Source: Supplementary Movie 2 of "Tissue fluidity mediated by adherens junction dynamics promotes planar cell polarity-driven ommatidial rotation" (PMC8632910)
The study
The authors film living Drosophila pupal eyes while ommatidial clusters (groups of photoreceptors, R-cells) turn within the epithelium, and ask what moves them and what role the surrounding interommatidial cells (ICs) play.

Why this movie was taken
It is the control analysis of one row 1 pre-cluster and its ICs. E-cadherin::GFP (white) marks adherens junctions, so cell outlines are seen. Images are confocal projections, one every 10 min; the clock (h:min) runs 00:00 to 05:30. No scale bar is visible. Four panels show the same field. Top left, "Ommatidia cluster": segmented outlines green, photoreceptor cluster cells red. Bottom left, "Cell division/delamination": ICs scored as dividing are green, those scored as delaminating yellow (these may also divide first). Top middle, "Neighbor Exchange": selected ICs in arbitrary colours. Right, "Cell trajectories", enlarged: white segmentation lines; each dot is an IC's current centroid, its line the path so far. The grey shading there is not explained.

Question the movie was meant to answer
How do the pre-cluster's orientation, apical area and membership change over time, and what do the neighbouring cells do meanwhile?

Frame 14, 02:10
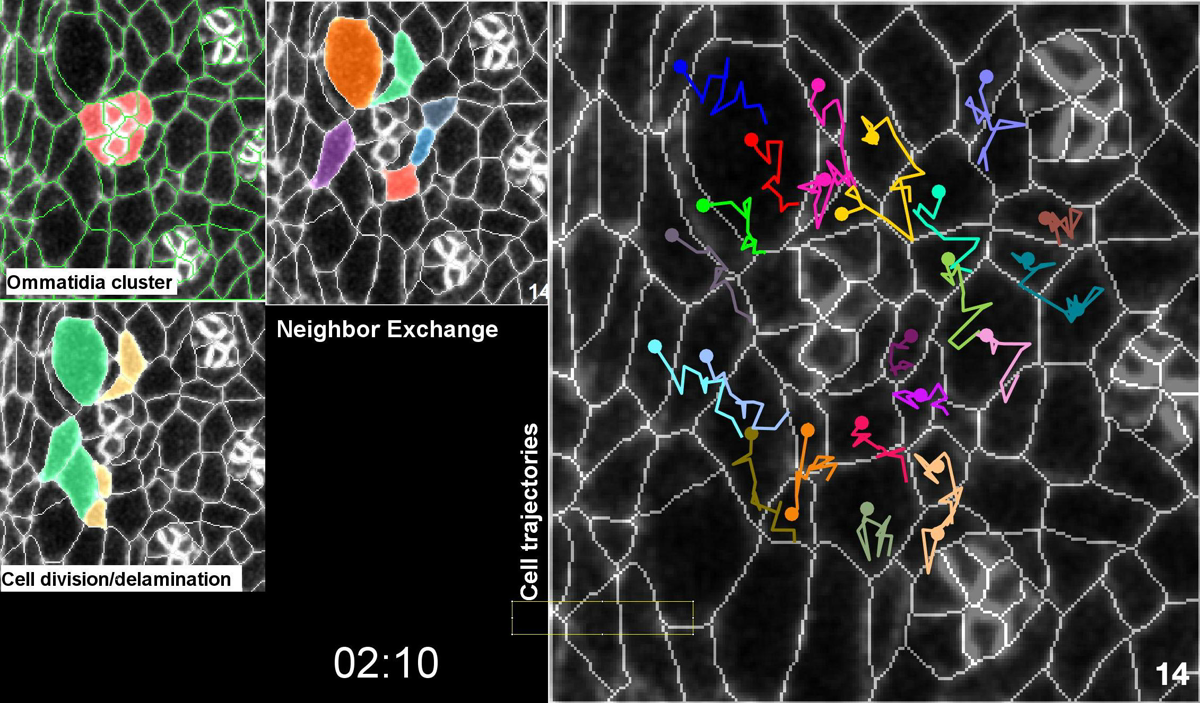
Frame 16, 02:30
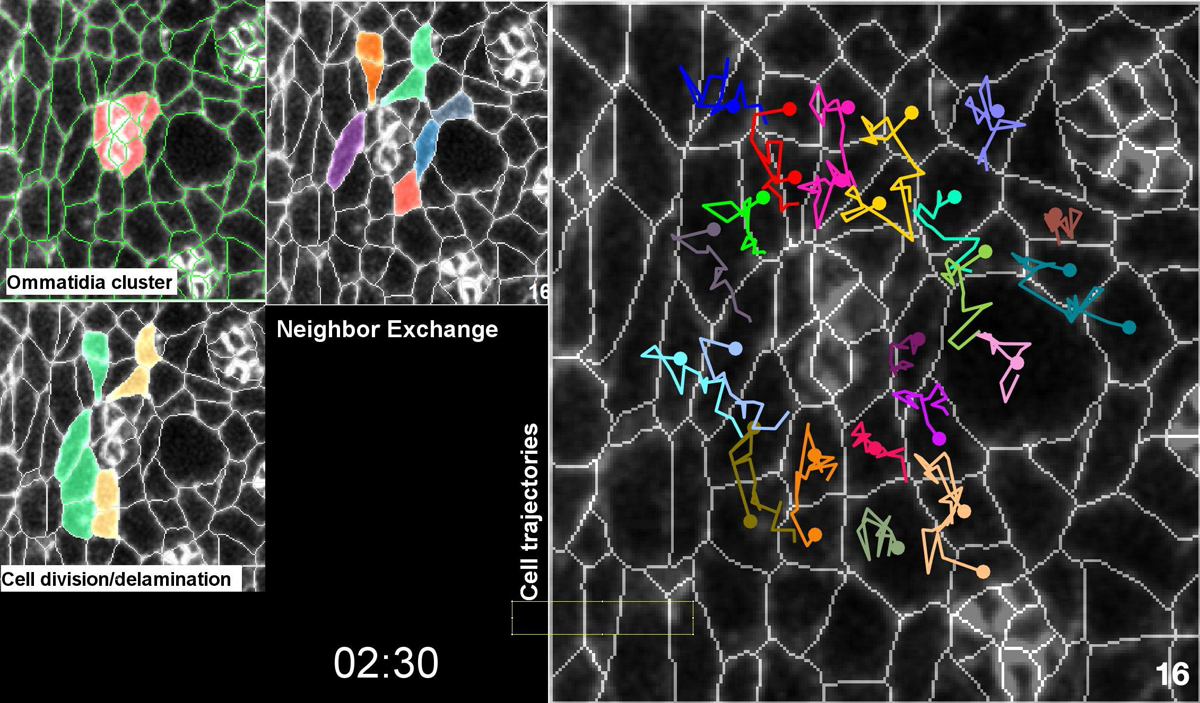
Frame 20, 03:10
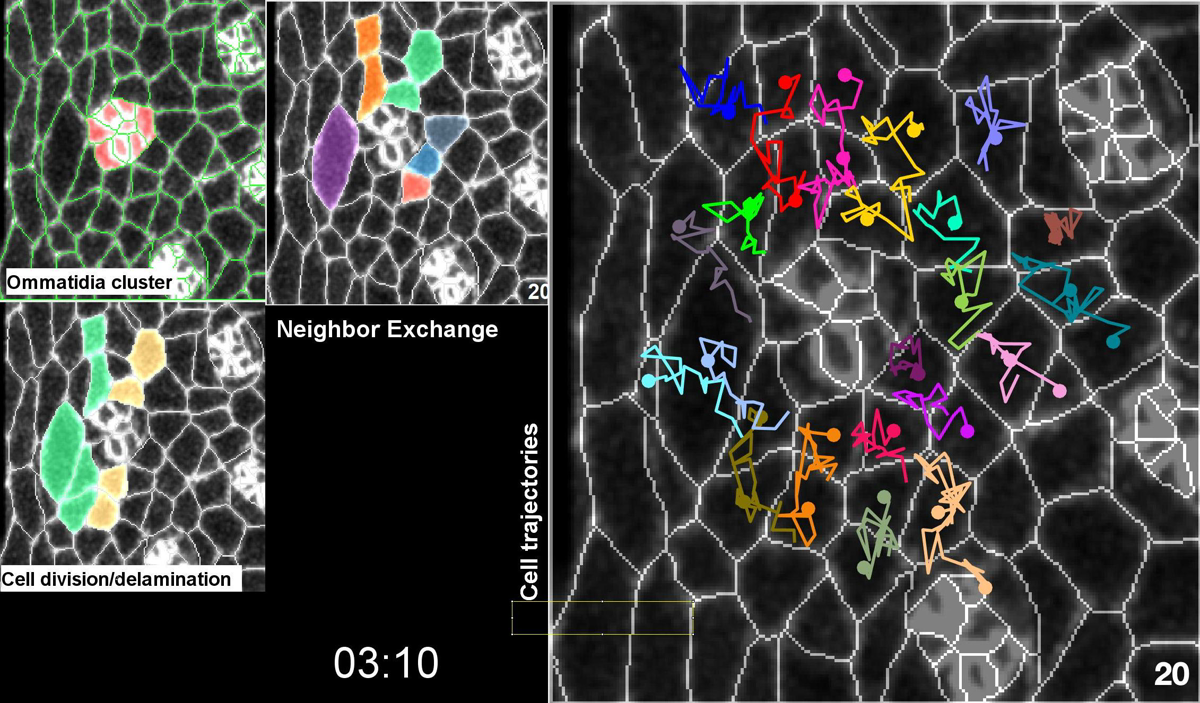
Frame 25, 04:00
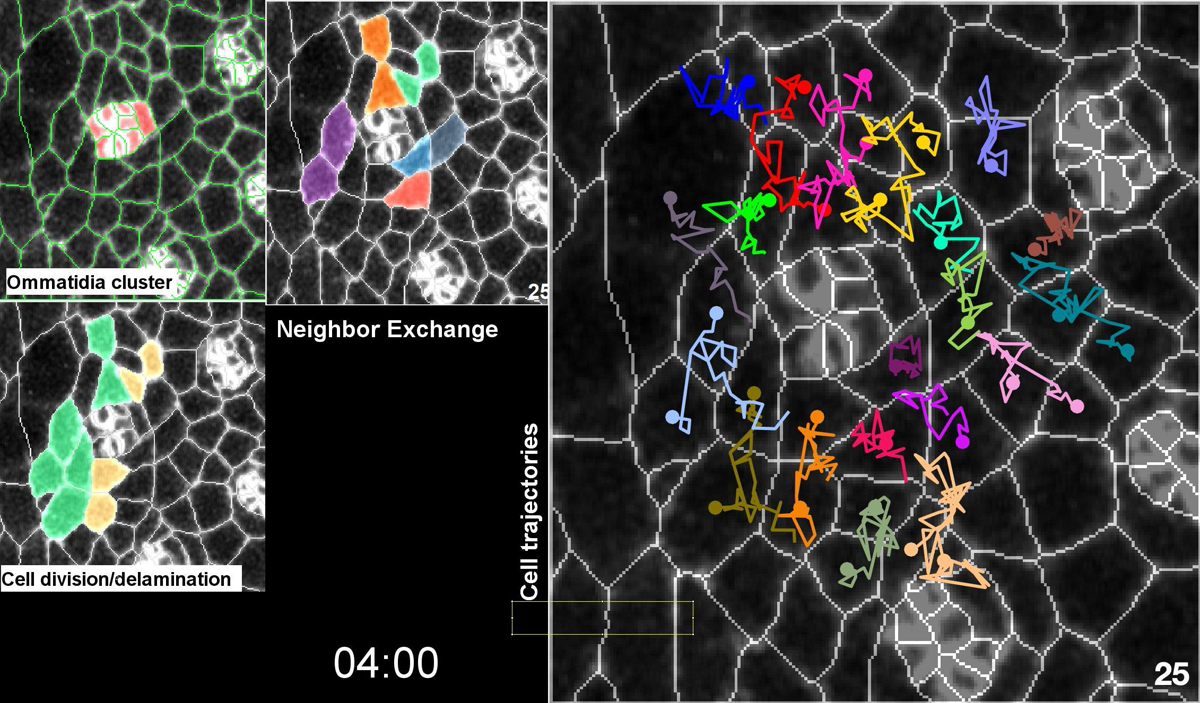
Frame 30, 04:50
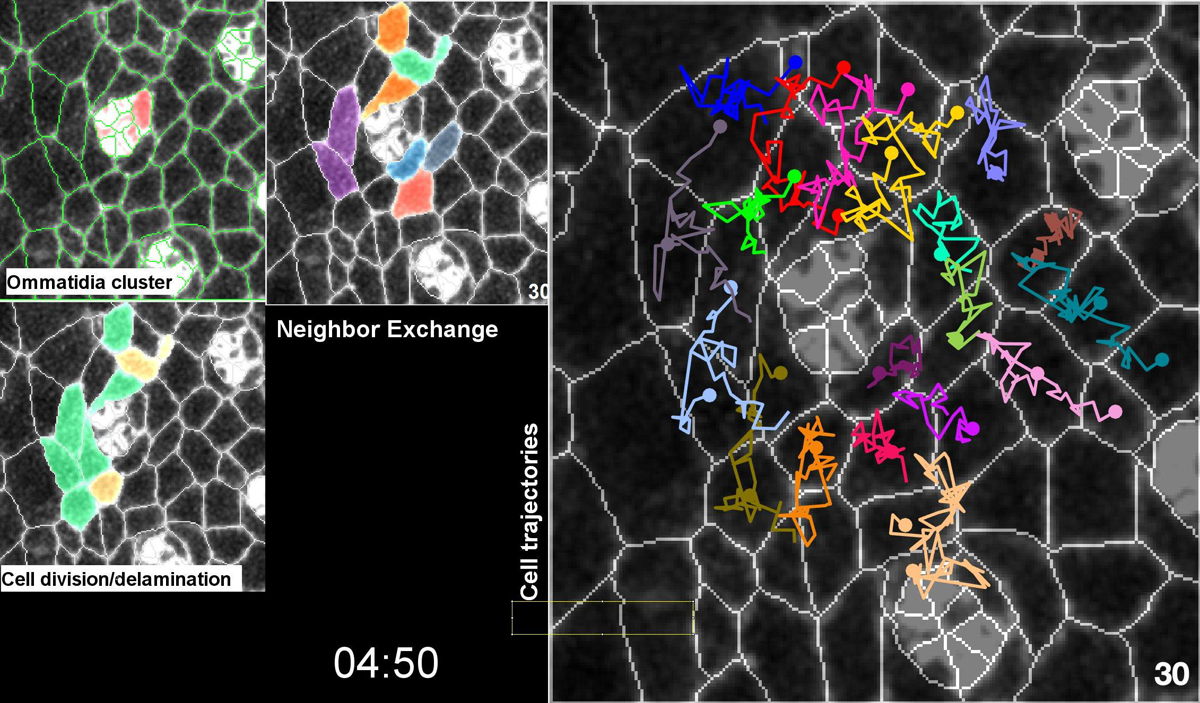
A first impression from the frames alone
The cluster turns against its ICs, so its outer junctions must slip. Seen: paired R-cell axes advance counter-clockwise to about 40° by 05:30, while most IC tracks end slightly clockwise of where they began around the cluster. The line joining two neighbouring clusters also turns about 10° clockwise. Inference: this is neither tissue rotation nor a ring of ICs carrying the cluster. The cluster must repeatedly exchange E-cadherin contacts with ICs at its rim. The slight counter-turn of the surroundings might be a reaction to torque from the cluster, but ordinary tissue shear would look the same.

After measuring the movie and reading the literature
Eye cell clusters turn while neighbours do not
In one filmed fly eye cluster, the photoreceptors turn about 40 degrees counter-clockwise while the surrounding cells do not travel with them; about half of the traceable rim contacts change hands, and the surroundings' slight clockwise drift looks more like ordinary tissue shear than recoil.

What could not be tested comes first. These movies contain no cluster turning the opposite way, exchanges per degree could not be counted, and only one wild-type cluster could be analysed.

Within that cluster the turn is real. From frame 10 to 34 the R2/R5 axis moves from -6 to about +32 deg and the five-cell body by 38-47 deg counter-clockwise, with backward steps. The interommatidial cells (ICs) are not carried along. Nine of 14 end-to-end tracks finish clockwise and five counter-clockwise; the direct fit, -7.9 deg, includes zero. Summed frame by frame, all ICs rotate -11.6 +/- 3.0 deg, but those within 150 px only -6.6 +/- 5.2. The line between two neighbouring clusters turns 7-9 deg clockwise. So relative turning is secure; the counter-drift is modest and uneven.

Does the rim exchange partners? Of six named R3/R4-IC pairs present early, three are lost and three are still scored late, two of these doubtful; one is gained. Some exchange is therefore seen, but not wholesale replacement. Whether slip caused it is untested, because divisions, delaminations and recruitment also alter this rim.

Recoil is the weaker reading of the drift. A vortex should have two equal and opposite gradients and fade with distance. The field has one gradient, 0.44 +/- 0.10 against -0.01 +/- 0.11, and is as strong farther out. Over three windows the cluster turns 16.6, 10.1 and 10.7 deg while ICs turn -5.9, -8.7 and +0.5. Counter-drift appears in 0 of 2 nmo movies, where ICs go slightly counter-clockwise; tracing there has a tested bias of up to -3 deg, in the other direction. Movie 1 shows lattice shear of the same sign overall, but the opposite sign early, and may be the same animal. Ordinary shear along the furrow is the best account, at about 70 percent. Against me, pooled control arrows in Figs 2f and 3k look somewhat clockwise by eye, so a collective reaction stays open.

The source paper already reports the main result: no coherent circular IC motion, continuing neighbour exchange, autonomous rotation in a permissive tissue, with cluster-IC exchanges included. An earlier paper says clusters rotate past neighbouring ICs (PMC6731590). What remains new is a small shear around one cluster with an ordinary explanation. The finding is right at its core, already published, and of low interest.

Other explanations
1. Reaction to cluster torque. FOR: opposite sign; pooled control arrows in Fig 2f and 3k look somewhat clockwise by eye (left up, top right, right down), unmeasured. AGAINST: no vortex gradient, no decay, no tracking of cluster rate; no counter-turn in nmo GOF, whose cluster turns CCW by eye. About 0.12.

2. Counter-drift is noise from few cells, divisions or registration. FOR: 5 of 14 tracks CCW; 10-34 fit includes zero; inner ring -6.6 +/- 5.2; one cluster. AGAINST: summed fit for all ICs is 3.9 s.e. from zero; window 18-26 is -6.3 deg, CI -9.0 to -3.6. About 0.18.

3. ICs carry the cluster. AGAINST: wrong sign or near zero. Under 0.02.

4. Whole-tissue or camera rotation causes the cluster turn. AGAINST: ICs and neighbour line turn the other way. Under 0.01.

5. Partner changes come from division, delamination and recruitment, not slip. FOR: all occur at this rim; 3 of 6 pairs remain. AGAINST: a 40 deg relative turn needs some exchange or large contact shear (inference). About 0.3 as the main cause.

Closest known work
Nearest: PMC8632910 (source, opened). Same: clusters turn autonomously, ICs do not circulate, exchanges including cluster-IC ones are scored for 11 control clusters. Left as new: only the unreported small clockwise shear around this one cluster and a short list of R-cell/IC pairs.

PMC6731590 (opened): states that clusters stay tightly connected as a unit while rotating past neighbouring interommatidial cells and the ECM. Same: the slip. Differs: passages read give no live IC drift.

Fiehler and Wolff 2007 (myosin at the boundary): known only through the review file, not opened. Searches on torque and counter-rotation found nothing closer.

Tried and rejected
First Movie 1 linking failed, replaced; some early peaks there are furrow cells, not clusters. Dots in Movies 3 and 4 stay at the start, so the growing line end was traced; some ends lag and Movie 4 loses several cells (overlay). The tracing was then tested on Movie 2, 12-16 unsplit tracks: dots -3.3, traced -6.2 deg at worst; this bias is clockwise, so it does not explain the CCW results. Movie 4 inner ring (5 cells, +2.5 +/- 7.7) is uninformative. Cluster angle in Movies 3 and 4 was not measured. Fig 2f arrows were not digitised. An exchange-per-degree count was not made because border fragments would inflate it. My first draft read the partner list as replacement throughout; the count narrowed that.

